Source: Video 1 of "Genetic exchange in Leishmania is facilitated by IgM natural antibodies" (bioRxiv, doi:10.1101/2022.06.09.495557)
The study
The authors ask whether components of host blood, which sand flies take up with each blood meal, affect the behaviour of Leishmania parasites and genetic exchange between them, in culture and in the sand fly gut.

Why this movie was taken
It is one of two recordings ("Event 1") of live Leishmania major in culture medium with 20% fetal bovine serum plus 5% heat-inactivated adult dog serum, taken 30 min after seeding. The cells are purified metacyclic promastigotes (the infective, flagellated stage), chosen to exclude rosettes that arise by multiplication in culture and to give a clear view of how parasites interact. The strain is not given for this movie. Phase contrast, greyscale, single panel; no fluorescent marker. Scale bar 20 µm according to the caption. No clock is printed and the frame interval is not stated; many frames in the file are repeats. The identification follows the file's caption label; other videos in the set were filmed in a similar way, so a mix-up cannot be fully excluded.

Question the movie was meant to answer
How do the parasites behave, and how do they interact with one another, in medium containing adult dog serum?

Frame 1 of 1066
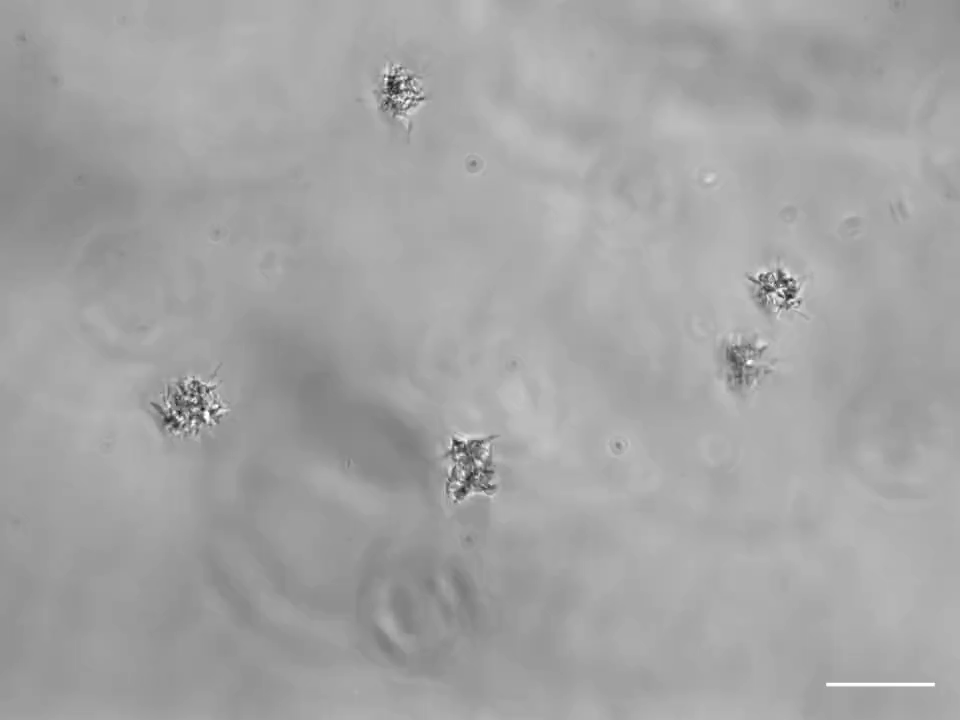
Leishmania major metacyclic promastigotes are slender, non-dividing cells, each driven by a single flagellum that beats mainly from tip to base and pulls the cell along flagellum first. Their surface is covered in lipophosphoglycan and other glycans that serum proteins can bind. In the sand fly, metacyclics gather in the foregut and are delivered into skin at the next bite, but that bite also brings in fresh host blood. The experiment asks whether serum makes the parasites associate, because close contact is presumably needed for genetic exchange.

Thirty minutes after seeding, the parasites are already strongly associated. Five compact clusters, each of many packed cells, bristle with projections that are probably cell ends and flagella, while few clearly recognisable single swimmers lie in focus. Because metacyclics do not normally divide, and the purification was meant to exclude dividing rosettes, these clusters more likely formed by cells joining than by division. Serum antibodies bridging neighbouring cells could do this; heat inactivation makes dog complement an unlikely cause, but this frame cannot identify the glue. At the captioned 20 µm, the bar would make each cluster only about 10–13 µm wide, too small for so many packed cells. The same bar is captioned 50 µm in a companion recording of metacyclics without dog serum, so the clusters are probably about 25–33 µm across. One still also cannot show whether the flagella are beating, or whether the two neighbouring clusters will meet.

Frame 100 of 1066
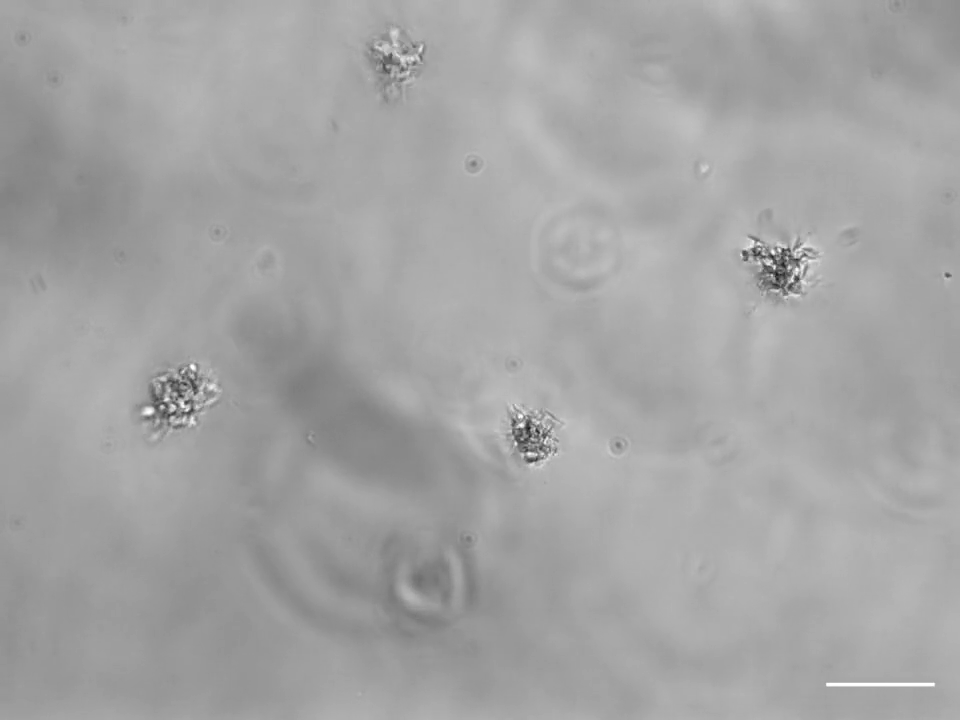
The two neighbouring clusters join, which shows directly that parasite groups can grow by capture rather than division. By frame 17 they form one elongated mass, by frame 34 it has drawn into a compact body, and it is still together at frame 100, so this is lasting adhesion rather than a passing overlap. This is joining of groups; nothing here shows cell membranes fusing. Rounding up implies that bonds between cells hold yet allow them to shift and gain contacts, as many weak, renewable links, perhaps serum antibodies, would.

The clusters are also mobile. The central one travels toward the merged pair, the left one moves inward and then back, and all change outline as they turn. Such differing paths argue against simple bulk flow. Probably many flagella still beat, their pulls largely cancelling and leaving a small, shifting net force that brings clusters within reach of each other. Without a known frame interval, speeds cannot be given.

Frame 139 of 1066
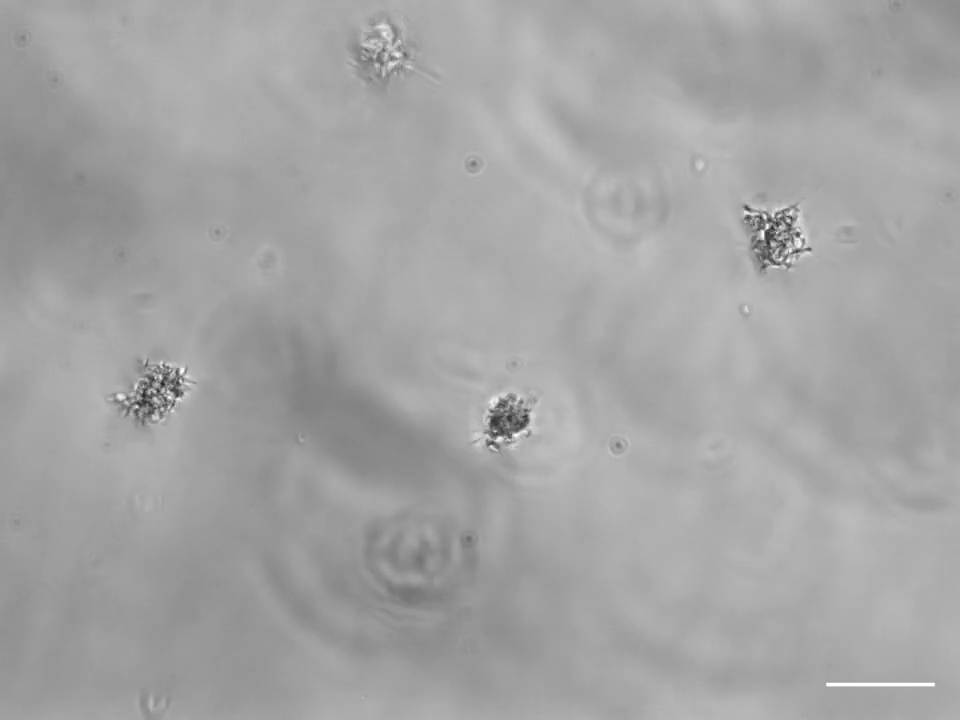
The four in-focus clusters stay intact and separate, so the adhesion endures but collisions are only occasional. The central cluster no longer approaches the merged pair; the gap between them widens slightly, so its earlier approach was more likely chance wandering than attraction.

The clusters keep turning and reshaping. The merged mass goes from broad and ragged to two-horned to nearly square, while the central one stretches and then becomes compact. Some of this is rotation, but probably bound cells also pivot as their flagella beat, with links that hold cells without locking them. The uppermost cluster briefly shows one long, thin projection, probably a flagellum or a cell attached by one end.

All four shift in broadly the same direction, so slow drift may contribute more than I implied. Still, the merged mass makes its move early and the central one later, and an out-of-focus body, probably another cluster, goes the other way sideways. Uniform flow does not explain that, although currents differing with depth could.

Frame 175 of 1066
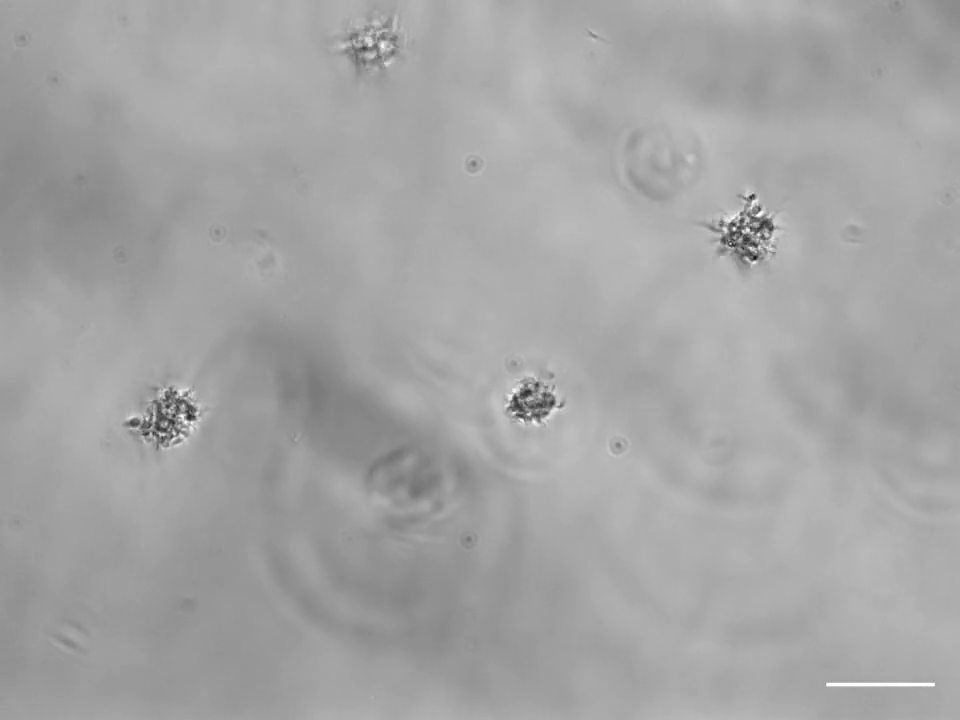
The clusters in focus now move on different paths, which weakens drift as the main cause and favours propulsion by their own flagella. The merged mass holds its place at first, then shifts toward the central cluster, mostly at the end, while the central one moves more steadily toward it; their gap narrows by about a sixth. The left cluster heads away from the merged mass's level, so neither uniform flow nor stage movement explains all three. The renewed approach need not be attraction: chance wandering would also open and close gaps.

The merged mass passes from its square, horned form through an elongated one to a compact, bristling body, without losing a visible piece. Fine projections, probably flagella, briefly extend from it. Rotation contributes, but bonds that let cells pivot still fit.

A slender body, probably a single promastigote, appears near the uppermost cluster, so not every parasite is captured. No new joining occurs.

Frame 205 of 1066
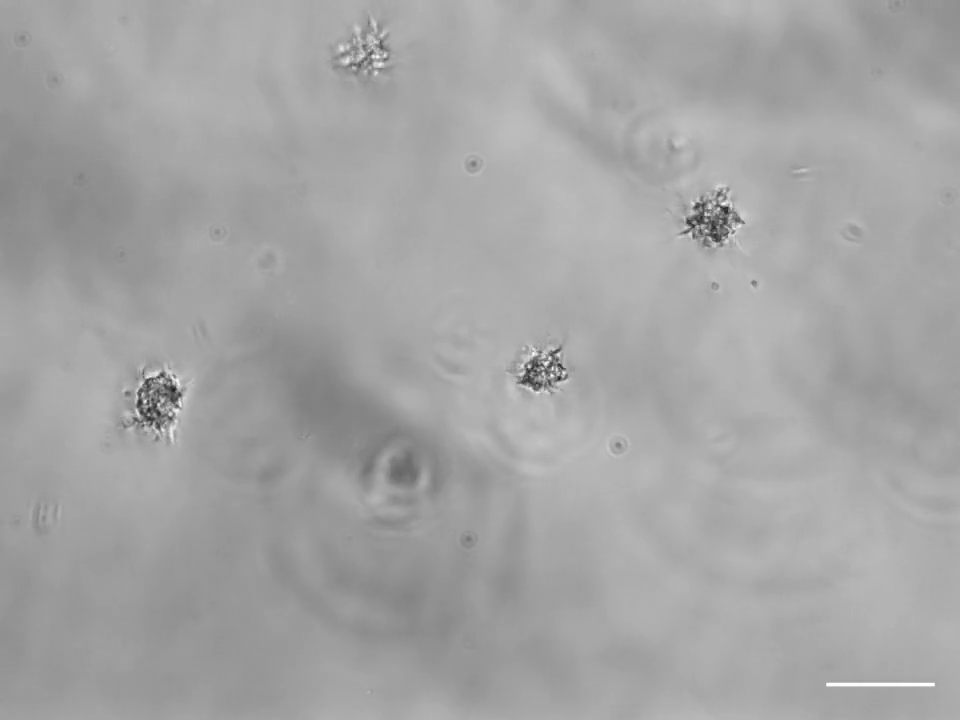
The clusters hold together, but their edges are now the active zone, where individual parasites swing out, pass by and perhaps come loose. On the central cluster a slender body, probably a promastigote held by one end, juts out and then draws in; a finer thread, probably a flagellum, follows on another side. Such cells keep freedom to move while anchored.

Beside the merged mass, two slender bodies, probably free promastigotes, appear. One moves away; the other comes closer and then is no longer visible, so capture and loss of focus are both possible. Two small round bodies also appear beneath the mass and stay nearly in place as it moves on. They may be shed fragments, rounded cells or promastigotes seen end-on, so slight loss from the edge is possible.

The merged mass moves off mainly in the second half, while the central cluster follows a different heading; their gap narrows by another sixth without contact. This again fits self-propulsion, without proving attraction.

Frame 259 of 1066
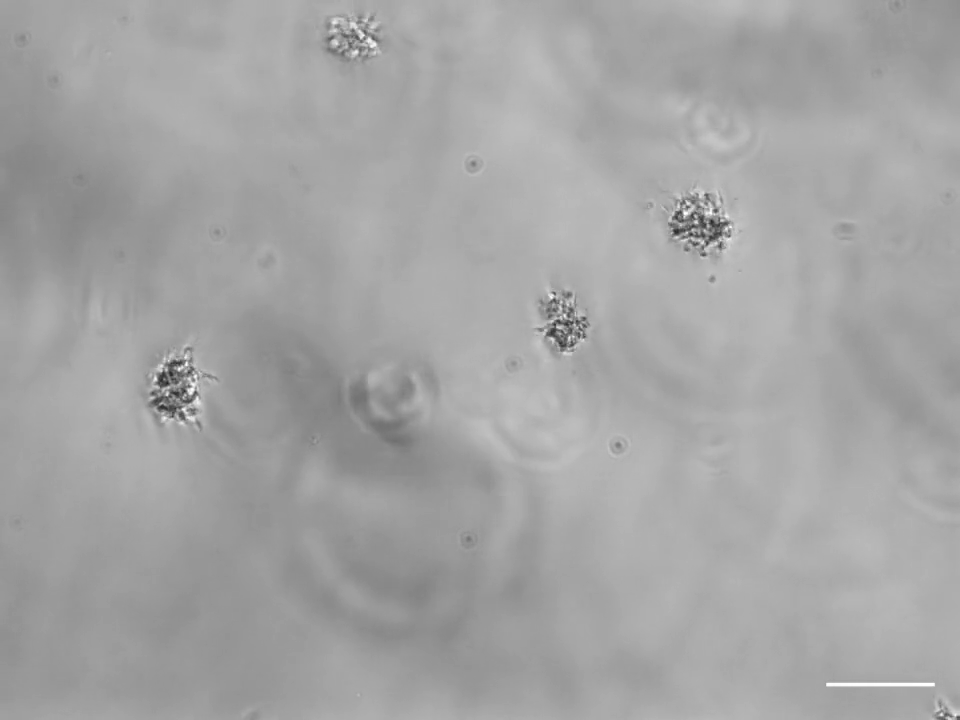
The central cluster is closing on the merged mass, bringing a second capture within reach. It does most of the travelling, about two and a half body lengths of a free promastigote and faster in the second half, while the merged mass nearly holds its place and edges toward it only late. Their gap shrinks by about a quarter, but they do not touch. An out-of-focus body, probably another cluster, heads the same way as the central one, so a local current could help. Self-propulsion still best explains why the merged mass stays behind, and repeated approach without contact does not establish attraction.

The central cluster stretches along its path and ends with a slight waist, without splitting. Turning may contribute, but cells pulling against yielding bonds would also do this. On the left cluster, a slender body, probably a promastigote held by one end, now juts out. Another bristling cluster enters at the field's edge, so clustering extends beyond this view.

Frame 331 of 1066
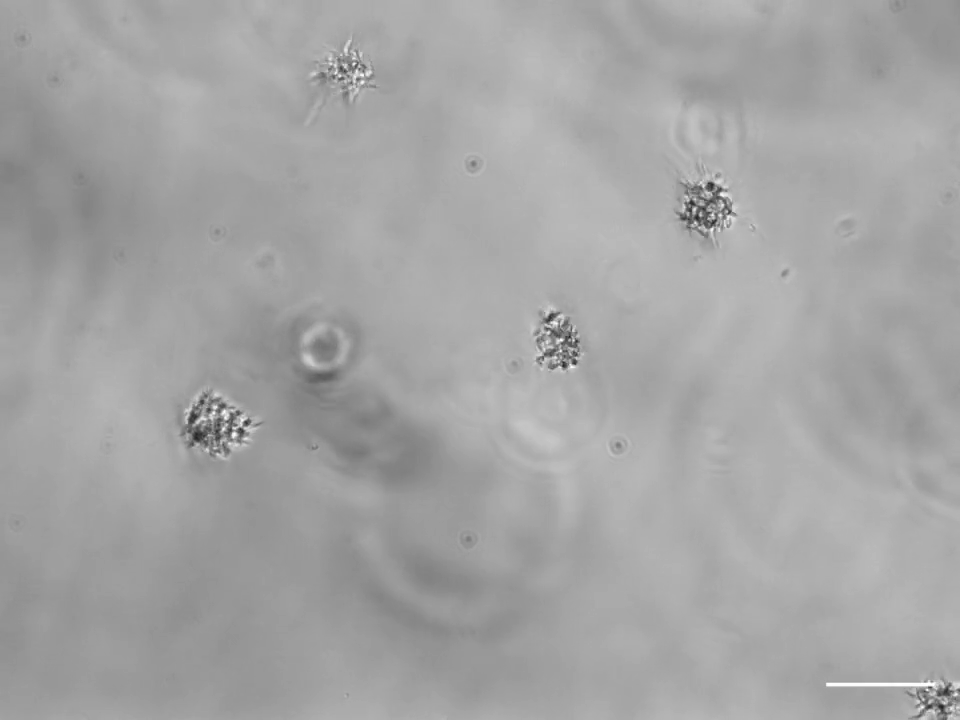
The near-capture fails: the central cluster edges closer to the merged mass until about frame 295, then turns away as the mass moves off too. Their gap ends almost a fifth wider than at frame 259, so chance wandering fits better than lasting attraction. The left cluster first hesitates, then travels about two and a half body lengths of a free promastigote toward the central one's side of the field, mostly in the second half. An out-of-focus body, probably another cluster, heads almost oppositely and sharpens, probably by swimming toward the focal plane. These crossing paths favour flagellar propulsion, though currents at different depths remain possible.

The clusters' edges stay active. The merged mass briefly extends a slender, forked projection near frame 319, and the uppermost cluster ends with long projections, probably flagella or parasites held by one end. The central cluster's waist disappears without splitting. A small body now lies farther from the merged mass, but whether it came loose is uncertain. No new joining occurs.

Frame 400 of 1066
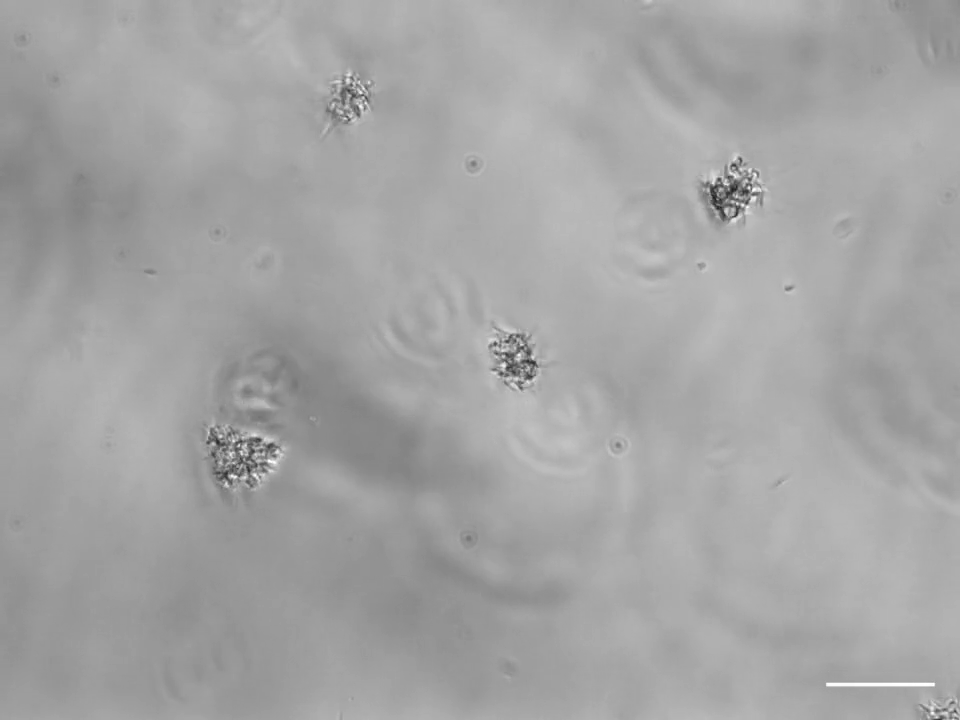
The clusters disperse rather than join: the central one moves away from the merged mass, mostly after frame 377, while the merged mass moves off more gradually in nearly the opposite direction. Their centre-to-centre gap widens by just over a third, strengthening the case for chance wandering.

An out-of-focus body, probably another cluster, crosses the merged mass in projection around frame 354 and emerges on the other side without joining. They were probably at different depths, so apparent overlap need not mean contact, and encounters must bring clusters together in three dimensions. A second such body closes on the left cluster as that cluster moves away on its own heading; they now look almost adjacent, but no contact is established.

The central cluster puts out spikes between frames 365 and 389, then looks more compact, as if bound parasites swing outward while anchored, though turning contributes. Slender bodies, probably free promastigotes, pass without visible capture. Small bodies near the merged mass barely shift, so strong local flow is unlikely unless they are stuck to a surface.

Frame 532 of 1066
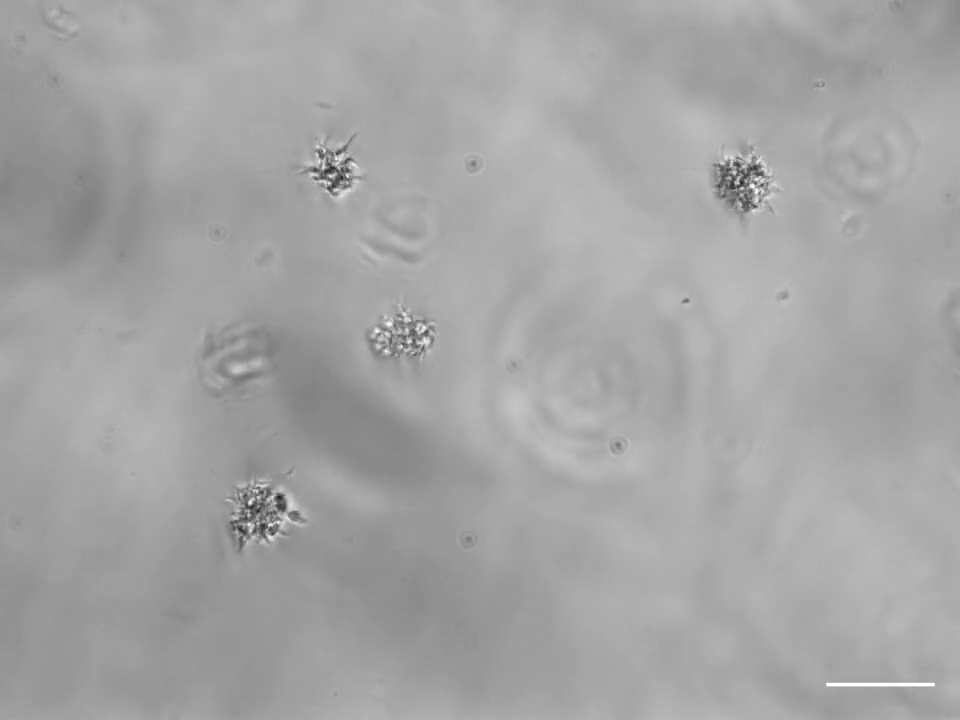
The clusters regroup without joining: the central one abandons the merged mass and travels steadily about five and a half body lengths of a free promastigote, while the merged mass only jitters in place. The uppermost cluster moves toward the central one's path, so their gap shrinks by about 40% and the gap to the merged mass widens by a third. Cohesive groups thus keep trading neighbours, as chance wandering predicts.

The left cluster settles the question of its near-adjacent, out-of-focus companion: they separate, roughly doubling their gap, mostly after frame 466, so no lasting bond formed. Another blurred body, probably a cluster, crosses beside and partly over the merged mass in projection and leaves, again probably at another depth.

The central cluster splays pointed cells outward around frames 444–466, then ends as an elongated, lobed mass, without splitting. The left cluster goes from triangular to bristling, with a plump body, perhaps a rounded parasite, at its edge. Pivoting anchored cells, plus turning, would explain both.

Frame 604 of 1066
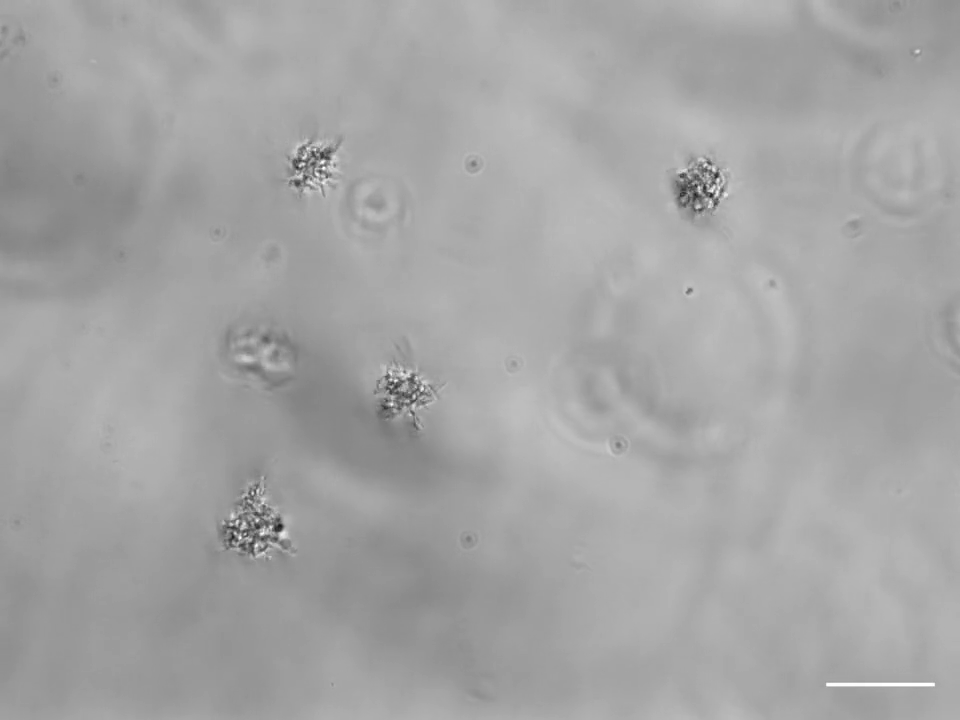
The regrouping reverses: the central cluster leaves the uppermost one and travels about three body lengths of a free promastigote toward the left cluster, mostly after frame 580. Its gap to the uppermost widens by about a third and its gap to the left cluster narrows by roughly an eighth, but nothing touches. The merged mass moves out a little and back, then from about frame 568 heads about two body lengths toward the central one's side of the field. These separate paths and start times favour flagellar pull over flow; small bodies nearby hardly move, which fits, though they could be stuck to a surface.

The central cluster splays slender, pointed bodies, probably anchored parasites or their flagella, as it moves off (frames 592–604). Perhaps the outward-swinging cells unbalance the pulls, though turning could also expose them. The left cluster ends with a tapering peak of packed cells and keeps its plump edge body, so that bond holds. A blurred body, probably a cluster, nears the uppermost one around frame 556 without joining.

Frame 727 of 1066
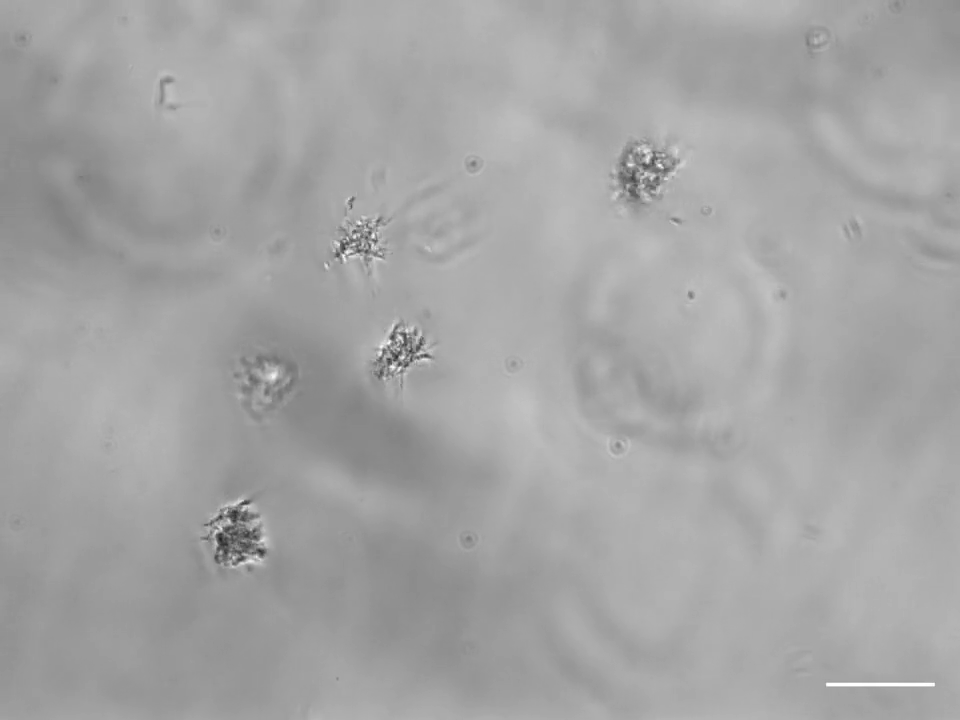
The uppermost and central clusters now converge, bringing another capture within reach. The central cluster first keeps going its old way, then after about frame 625 turns back and covers roughly three body lengths of a free promastigote; the uppermost, nearly still at first, comes about four to meet it. Their centre-to-centre gap halves without contact. Nearly opposite headings fit flagellar propulsion better than uniform flow, but the earlier separation shows that approach alone is not attraction.

The merged mass travels about three body lengths toward that pair's side, mostly before frame 686, then jitters. The central cluster becomes elongated, while the uppermost splays slender projections; one outlying body may be an anchored parasite or one working loose. The left cluster loses its peak and its plump body is no longer distinguishable, through detachment or turning.

Away from the clusters, parasites also seem to associate in the smallest number: a jointed body enters around frame 671 and folds and reopens at a hinge, with slender segments at an angle and a fine thread at frame 727. It is probably two promastigotes stuck together, although one sharply bending cell with its flagellum is possible.

